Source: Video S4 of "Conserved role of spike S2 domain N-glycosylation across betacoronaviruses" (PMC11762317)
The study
The authors change asparagine to glutamine at five N-glycosylation sites in the S2 stem of SARS-CoV-2 spike (N1098, N1134, N1158, N1173, N1194; called G1 to G5), singly and in combination, and test spike function in cell and virus-particle assays.

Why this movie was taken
It is one of a set of live co-culture movies (parent spike, several mutants, no spike). Here the donor cells are human 293T cells transiently transfected with G12345, the D614G spike lacking all five stem sites. Donors were labelled with CMFDA CellTracker dye (green) and added onto a monolayer of unlabelled 293T-ACE2 acceptor cells (grey, no dye). Green marks donor-cell dye, not spike itself. Single panel, Incucyte S3 imaging started immediately after mixing, every 2 h for 24 h; clock at lower right. Scale bar 400 µm; printed field 1.75 x 1.29 mm.

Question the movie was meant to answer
Do donor and acceptor cells fuse into syncytia (large multinucleated cells) over 24 h, and if so when, where and how extensively?

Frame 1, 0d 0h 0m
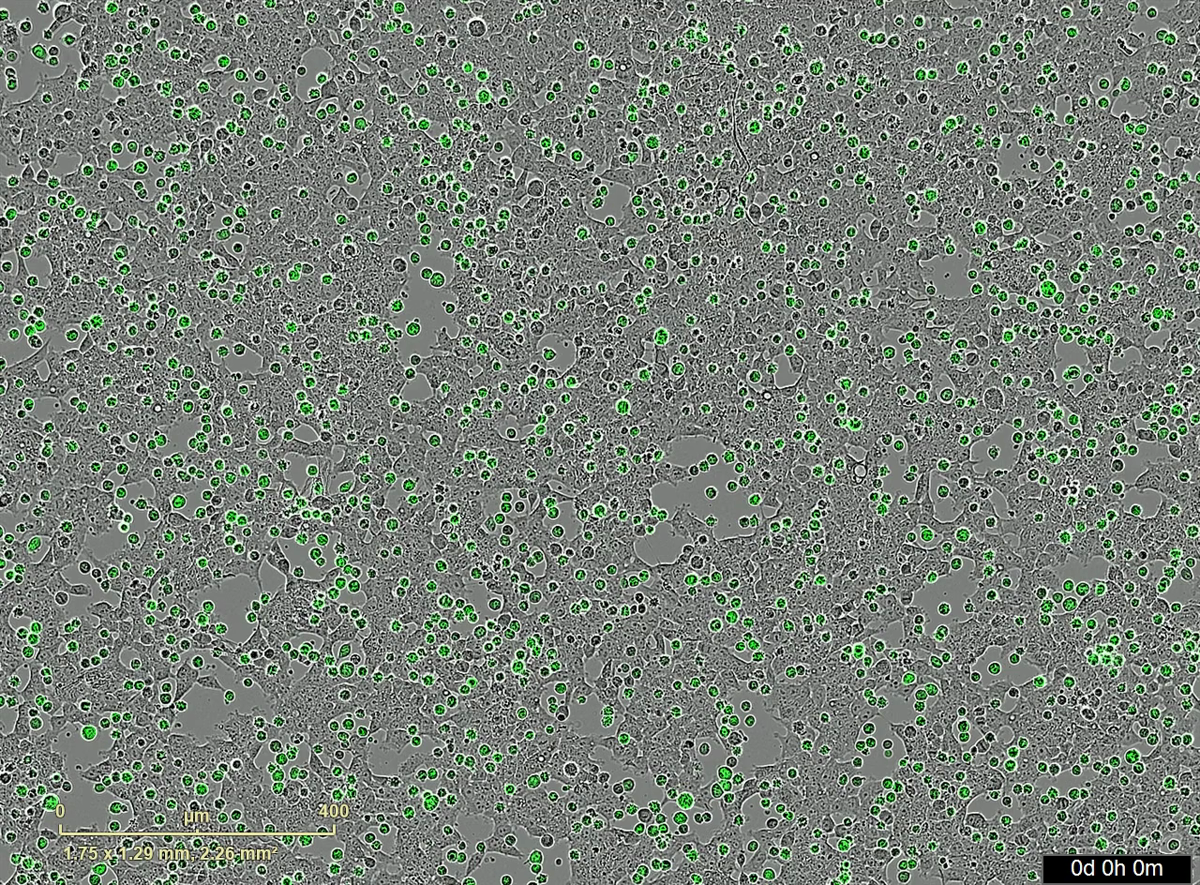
Human 293T donor cells displaying the G12345 spike have just settled onto 293T cells expressing its receptor, ACE2, so this is the pre-fusion baseline. In the parent protein, as known from other work, S1 binds ACE2 on a neighbouring cell, proteolytic processing frees S2 to insert its fusion peptide, and the stem then refolds, pulling the two membranes together. Once a pore opens and widens, the cytoplasms mix and the nuclei share one syncytium, which can recruit further ACE2 cells. G12345 lacks all five stem glycans, so the test is whether spike can still reach the surface, be processed and refold without them; a fusion readout alone cannot separate these steps.

CMFDA is trapped in the cytosol, so a fusing donor should spread its dye through a larger shared cell. Here the dye remains in separate, round bodies about 15–20 µm across, typical of freshly detached cells that have not yet spread; only a few labelled cells are elongated. The acceptors beneath are flat and adherent, forming a nearly continuous sheet with cell-free gaps. Donors touch acceptors almost everywhere, so contact should not be limiting, and no syncytium is evident. Some round cells carry little dye, probably weakly labelled donors or loosely attached acceptors.

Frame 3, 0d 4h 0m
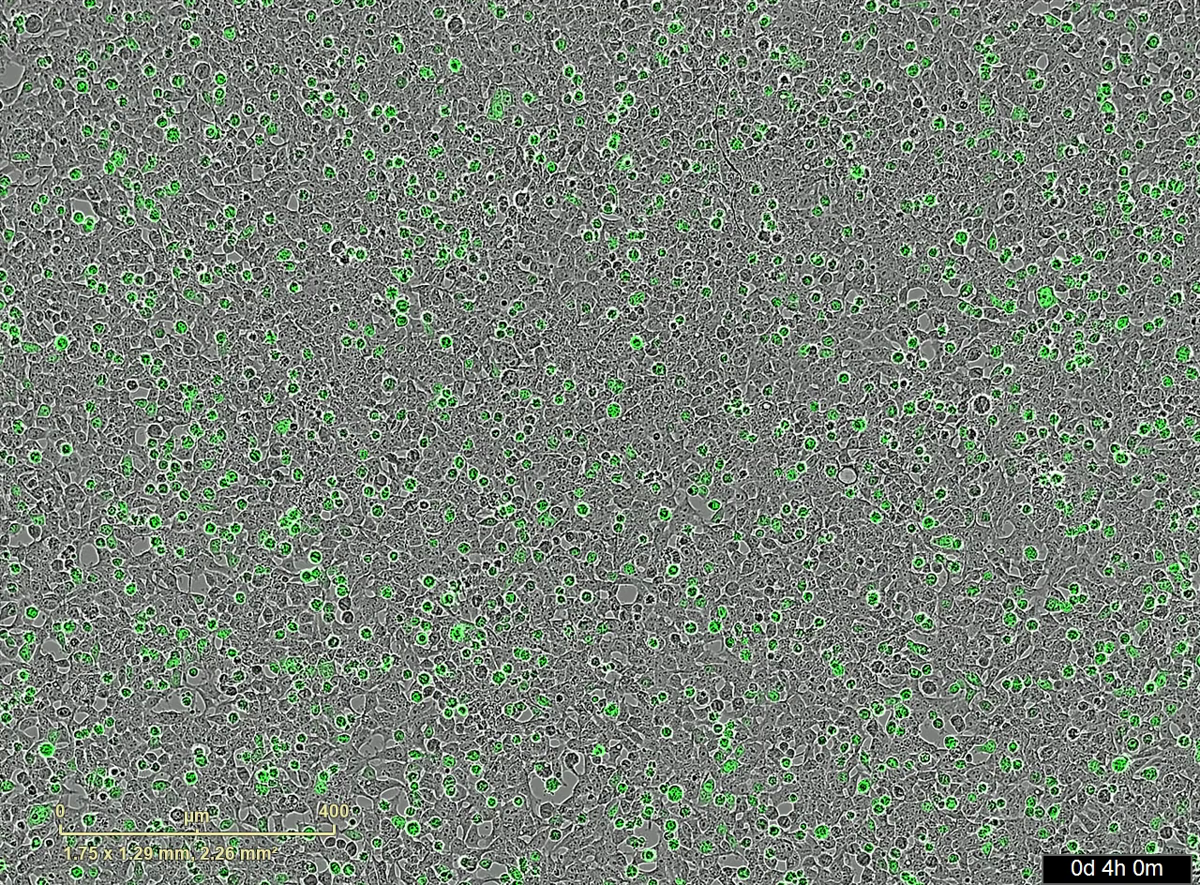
The co-culture is mainly attaching and spreading, with no clear sign of fusion by 4 h. Acceptors, with some contribution from settling donors, shrink the cell-free gaps from about 6% of the field to about 1% by 2 h and 0.2% by 4 h. That is too fast for division to explain, since 293T cells double in roughly a day; the acceptors probably re-expanded after contracting during medium change and handling.

Many donors have flattened into the sheet, so CMFDA now fills angular, dimmer profiles among the remaining round cells. This widens donor–acceptor contact, but thinning one cell also dims its dye, so dimmer signal alone does not show cytoplasmic mixing.

Some labelled patches reach about 50–70 µm and a few chains are longer, but touching donors already formed clusters of 50–70 µm at mixing, and at 4 h the companion no-spike movie has more such patches. They are therefore probably adjoining donors. One oversized donor was already about 28 µm across at 0 h, roughly twice its neighbours, and is about 31 µm at 4 h, so its size predates contact with acceptors. In the companion parent-spike movie, smooth bodies with diffuse dye and several nucleus-like spots are visible by 2–4 h; none is seen here.

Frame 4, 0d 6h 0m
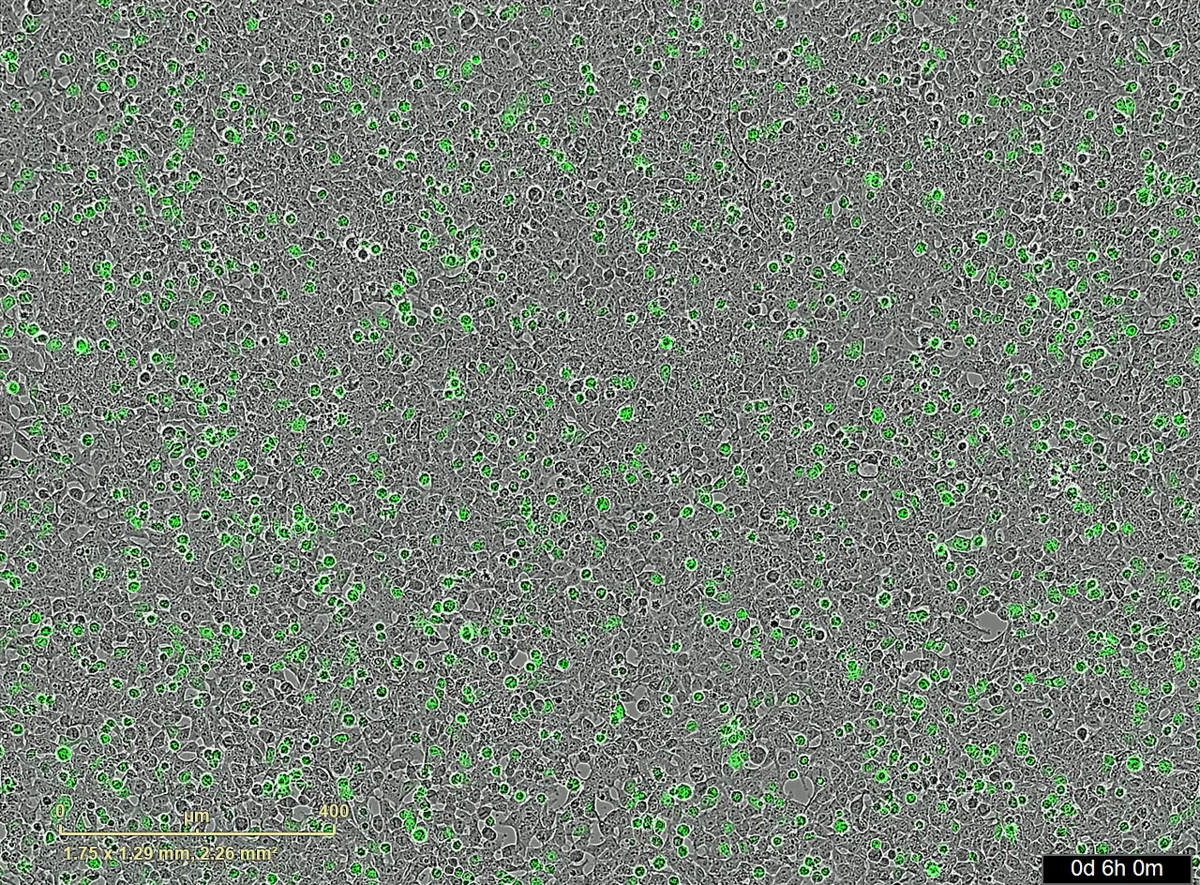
The co-culture keeps settling into one sheet, with no clear step toward syncytia. More donors have flattened among the acceptors, so CMFDA fills more dim, angular profiles, and several remaining cell-free gaps have shrunk. Many donors are still round, separate and brightly labelled, which means most have not shared their cytosol with neighbours.

The larger labelled patches offer the best test so far. Several can be followed from 4 h, and they stay about the same size instead of expanding into surrounding acceptors; at least one looks fainter and more broken up. This weakens the idea that they were growing syncytia and favours spread donors or adjoining donor clusters, although small, stalled fusions cannot be excluded.

Donor–acceptor contact is now extensive, so its lack is unlikely to be the limit. G12345 spike may be scarce at the surface, poorly processed or slow to refold, but this movie cannot tell which.

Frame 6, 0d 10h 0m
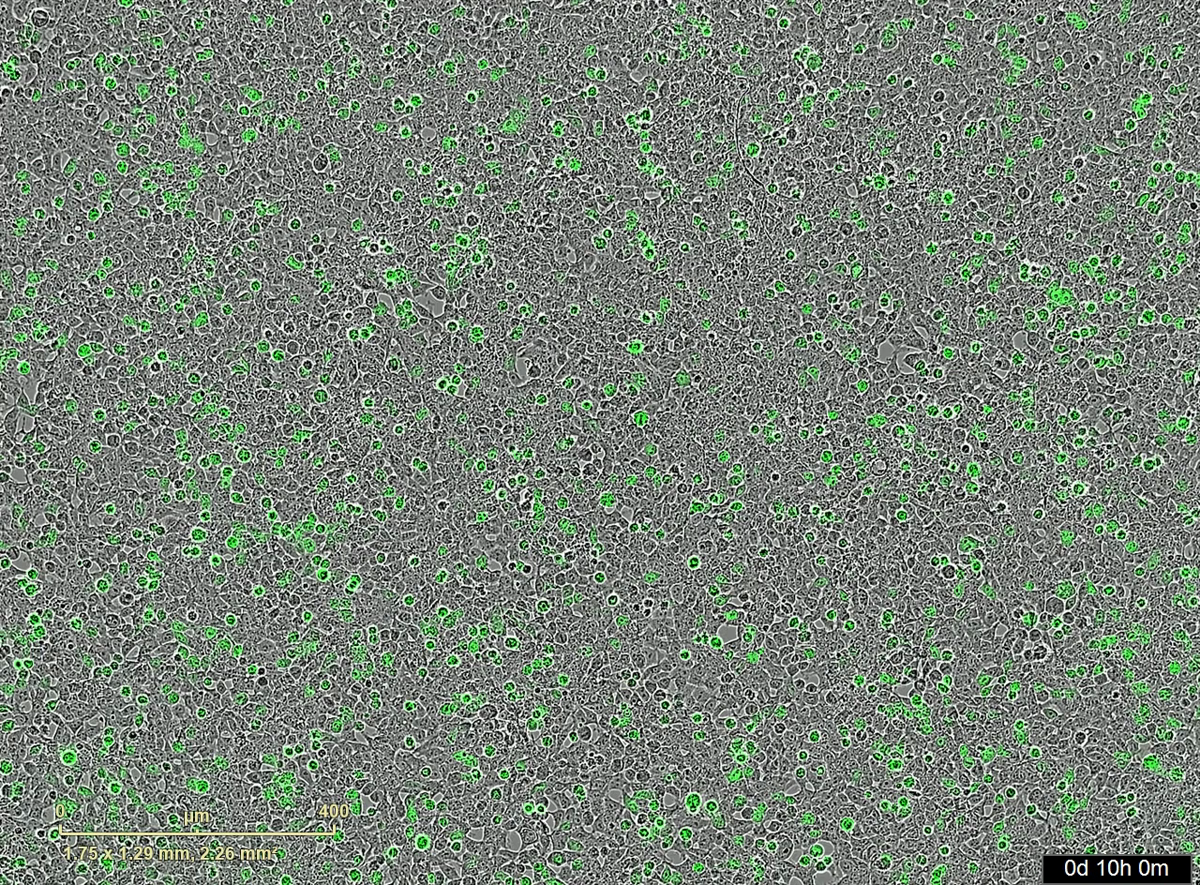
Donors keep integrating into the acceptor sheet, and syncytium formation remains at most small and local. By 10 h fewer donors are round, and more CMFDA lies in flattened, irregular, granular-looking profiles. Many compact, separately labelled donors persist, so most have not visibly mixed cytosol with neighbours. No-spike donors take on the same granular look in their own movie, so fusion is not needed to explain it.

One labelled patch, in the densest donor region, now spans roughly 80 µm or more with its fringe. Several round donors already crowded that spot at 6 and 8 h, so it could be their joint flattening or a small fusion among them and acceptors; its uneven dye leaves this open. On the opposite side of the field, the oversized donor present since mixing flattens from about 32 µm at 6 h to about 45 µm, exposing two dark round spots that are probably nuclei. It is most likely a large binucleate donor spreading, although it now touches fainter labelled cells.

Some small gaps close while new ones open by 8 h, one beside clustered donors. Local contraction or cell detachment probably explains them. Fusion can also pull a monolayer apart, but no large syncytium borders these gaps.

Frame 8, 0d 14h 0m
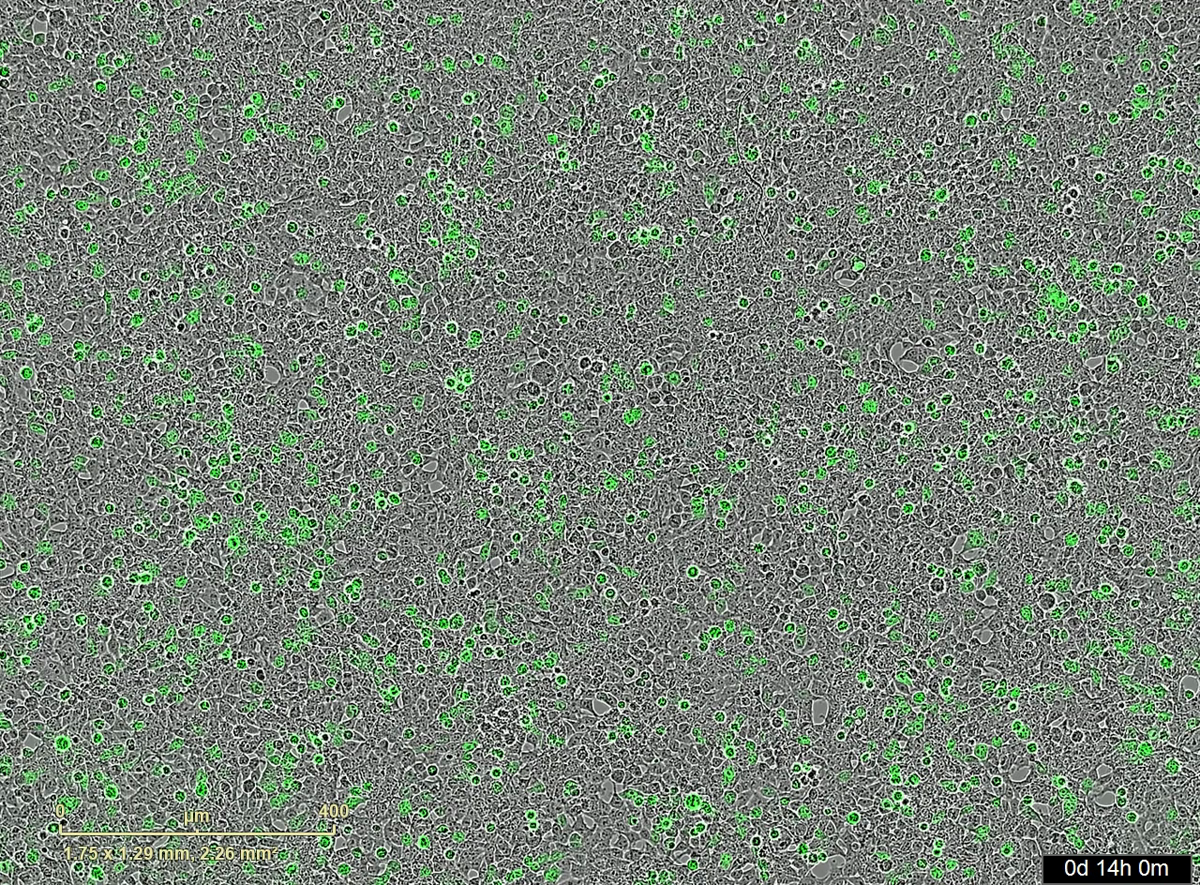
The co-culture still behaves as a sheet of mostly individual cells, and G12345 spike has produced no clear, expanding syncytium by 14 h. Donors continue to flatten among the acceptors, so CMFDA lies in more dim, granular profiles. The labelled area and total displayed dye signal hold steady, so spreading and probably some division are likelier than dye loss, and no cytoplasmic mixing is needed.

The roughly 80 µm patch from 10 h is the informative case. It stays crowded at 12 h, then by 14 h resolves into several smaller labelled profiles, favouring a cluster of donors over one fused cell. In the middle of the sheet, a tight group of three bright round donors becomes four but keeps separate outlines, so touching donors have not merged. On the opposite side of the field, the large flattened donor stays near 45–50 µm and keeps two dark, probably nuclear, spots. Since it was oversized from the start and is not growing, it is unlikely to be recruiting acceptors.

The gap beside clustered donors closes as cells spread across it, while smaller rounded gaps open elsewhere. With no large syncytium around them, local cell contraction or rearrangement is the likelier cause.

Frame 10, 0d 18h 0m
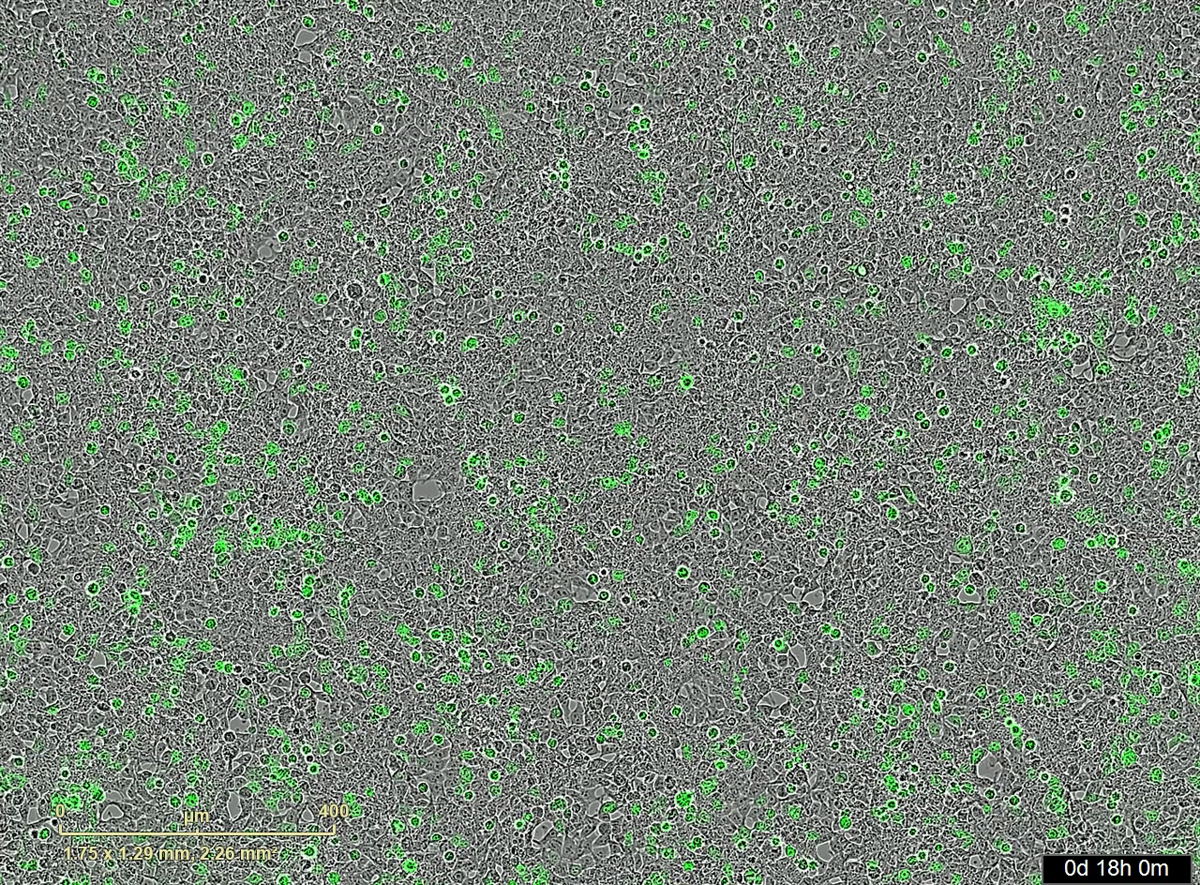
The co-culture remains mostly individual cells, and through 18 h G12345 spike still has not driven an expanding syncytium. Flattening donors continue to take on dim, granular profiles, while many compact, brightly labelled donors keep their own CMFDA. The tight group in the middle of the sheet shows three bright round donors with separate outlines at 16 and 18 h, so prolonged donor contact has not merged them.

In the densest donor region, neighbouring labelled profiles draw together by 16 h and persist at 18 h as an uneven band roughly 130 µm long but only a few cells wide. A row of flattened donors is likelier than a syncytium, because the band assembles from cells already there, its dye stays patchy, and no-spike donors form longer bands at this stage. Near the scale bar, a few flat and round donors crowd into a cluster by 18 h as gaps open beside it, probably through local contraction. The large binucleate-looking donor on the opposite side persists at about 50 µm without clear growth.

Gaps keep turning over: some close, while one in the central sheet widens to about 45 µm with no large fused cell beside it. Local contraction remains the probable cause.

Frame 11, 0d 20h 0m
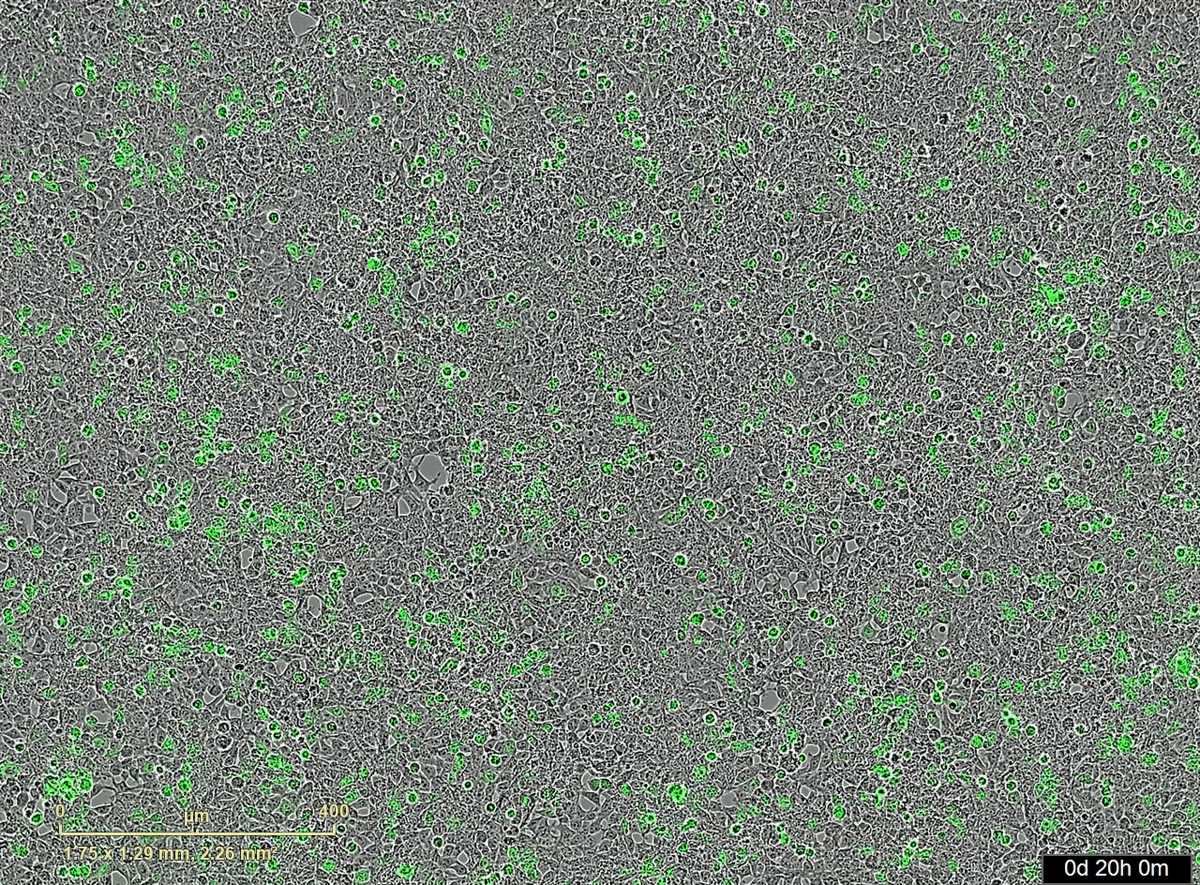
The co-culture still consists mostly of individual cells, and at 20 h G12345 spike has produced no clear syncytium. The band in the dense donor region broadens and becomes more diffuse while keeping its length of roughly 130 µm. It neither smooths into one body nor lengthens, which fits flattened donors lying side by side. Just beside it, a few round donors settle into a bright patch about 40 µm wide, probably by flattening together, though a small fusion cannot be excluded.

Near the scale bar, the crowding donors form a tight cluster of about four bright lobes with distinct borders beside a cell-free gap. Contact without visible merging is the simplest reading. At the field edge on the opposite side, a bright compact body about 45 µm across comes fully into view with a dimmer fringe; it could be a clump of donors or a small contracted syncytium, and its origin lies outside the field.

In the central trio, two donors stay round, bright and separate while the third becomes much fainter, perhaps spreading or detaching. Its dye does not visibly pass into a shared body. The large donor on the opposite side looks more irregular as fainter labelled cells crowd it.

The central gap widens slightly to about 50 µm and several smaller gaps open nearby, while others narrow. No large fused cell borders them, so local contraction or cell loss remains likelier.

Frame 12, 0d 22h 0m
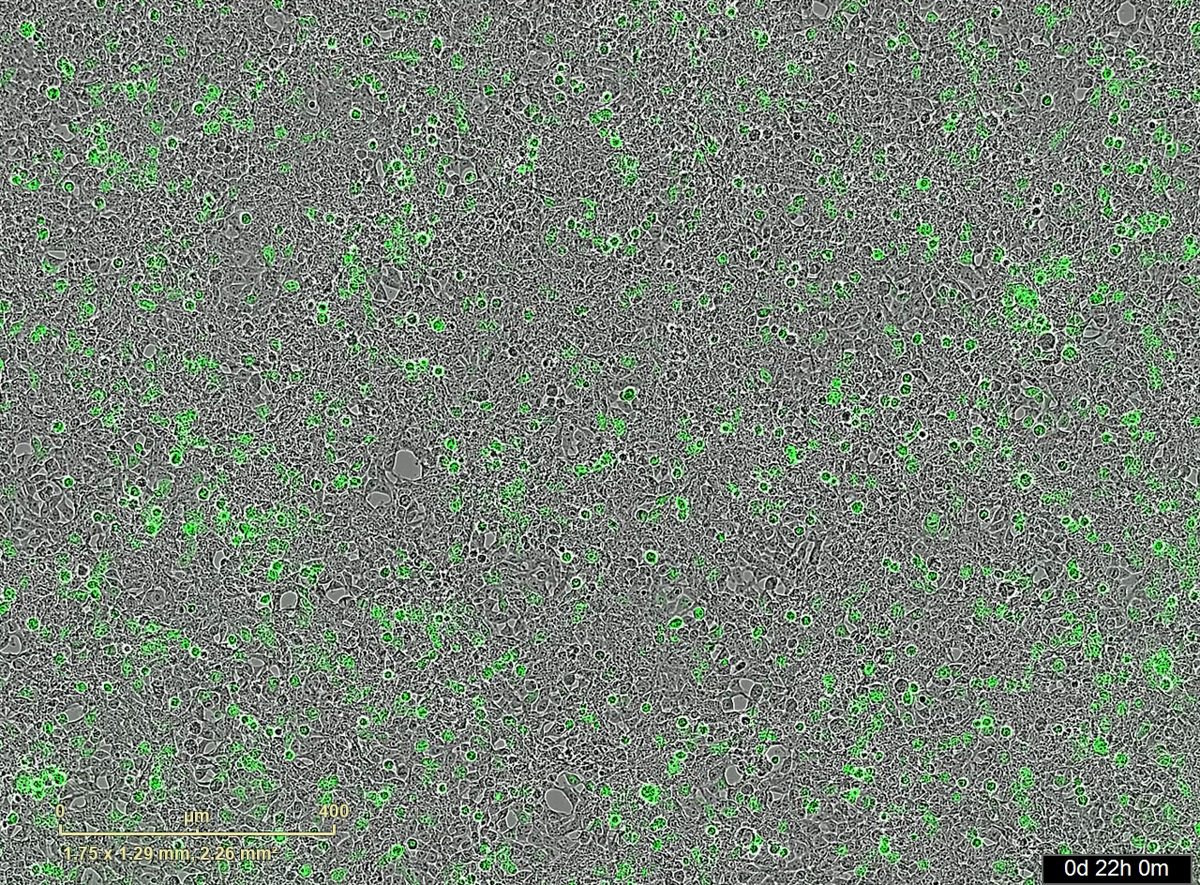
The co-culture remains a sheet of mostly individual cells, and at 22 h G12345 spike still has not driven a clear, expanding syncytium. The 40 µm patch beside the band loosens into at least two bright donors within fainter labelled material. That favours donors that were only crowded together, though a small fusion among them cannot be excluded. In the corner nearest the scale bar, the tightly packed donors keep separate outlines and separate CMFDA, so even dense contact has not visibly merged them. On the opposite side, the large binucleate-looking donor stays near 45–50 µm, with fainter labelled cells around it.

The bright body near the field edge on that side now shows a dense, granular centre within a fringe, about 60–70 µm in all, with a round donor still distinct beside it. It is the best remaining candidate for a small syncytium, but a clump of donors would look the same.

The cell-free gaps keep turning over. The central gap persists at about 45–50 µm, a neighbouring one enlarges and others narrow, while another gap lower in the sheet opens to about 40 µm. No large fused cell borders these gaps, so local contraction or cell loss remains the likelier cause. The whole field shifts together, which is not cell migration.

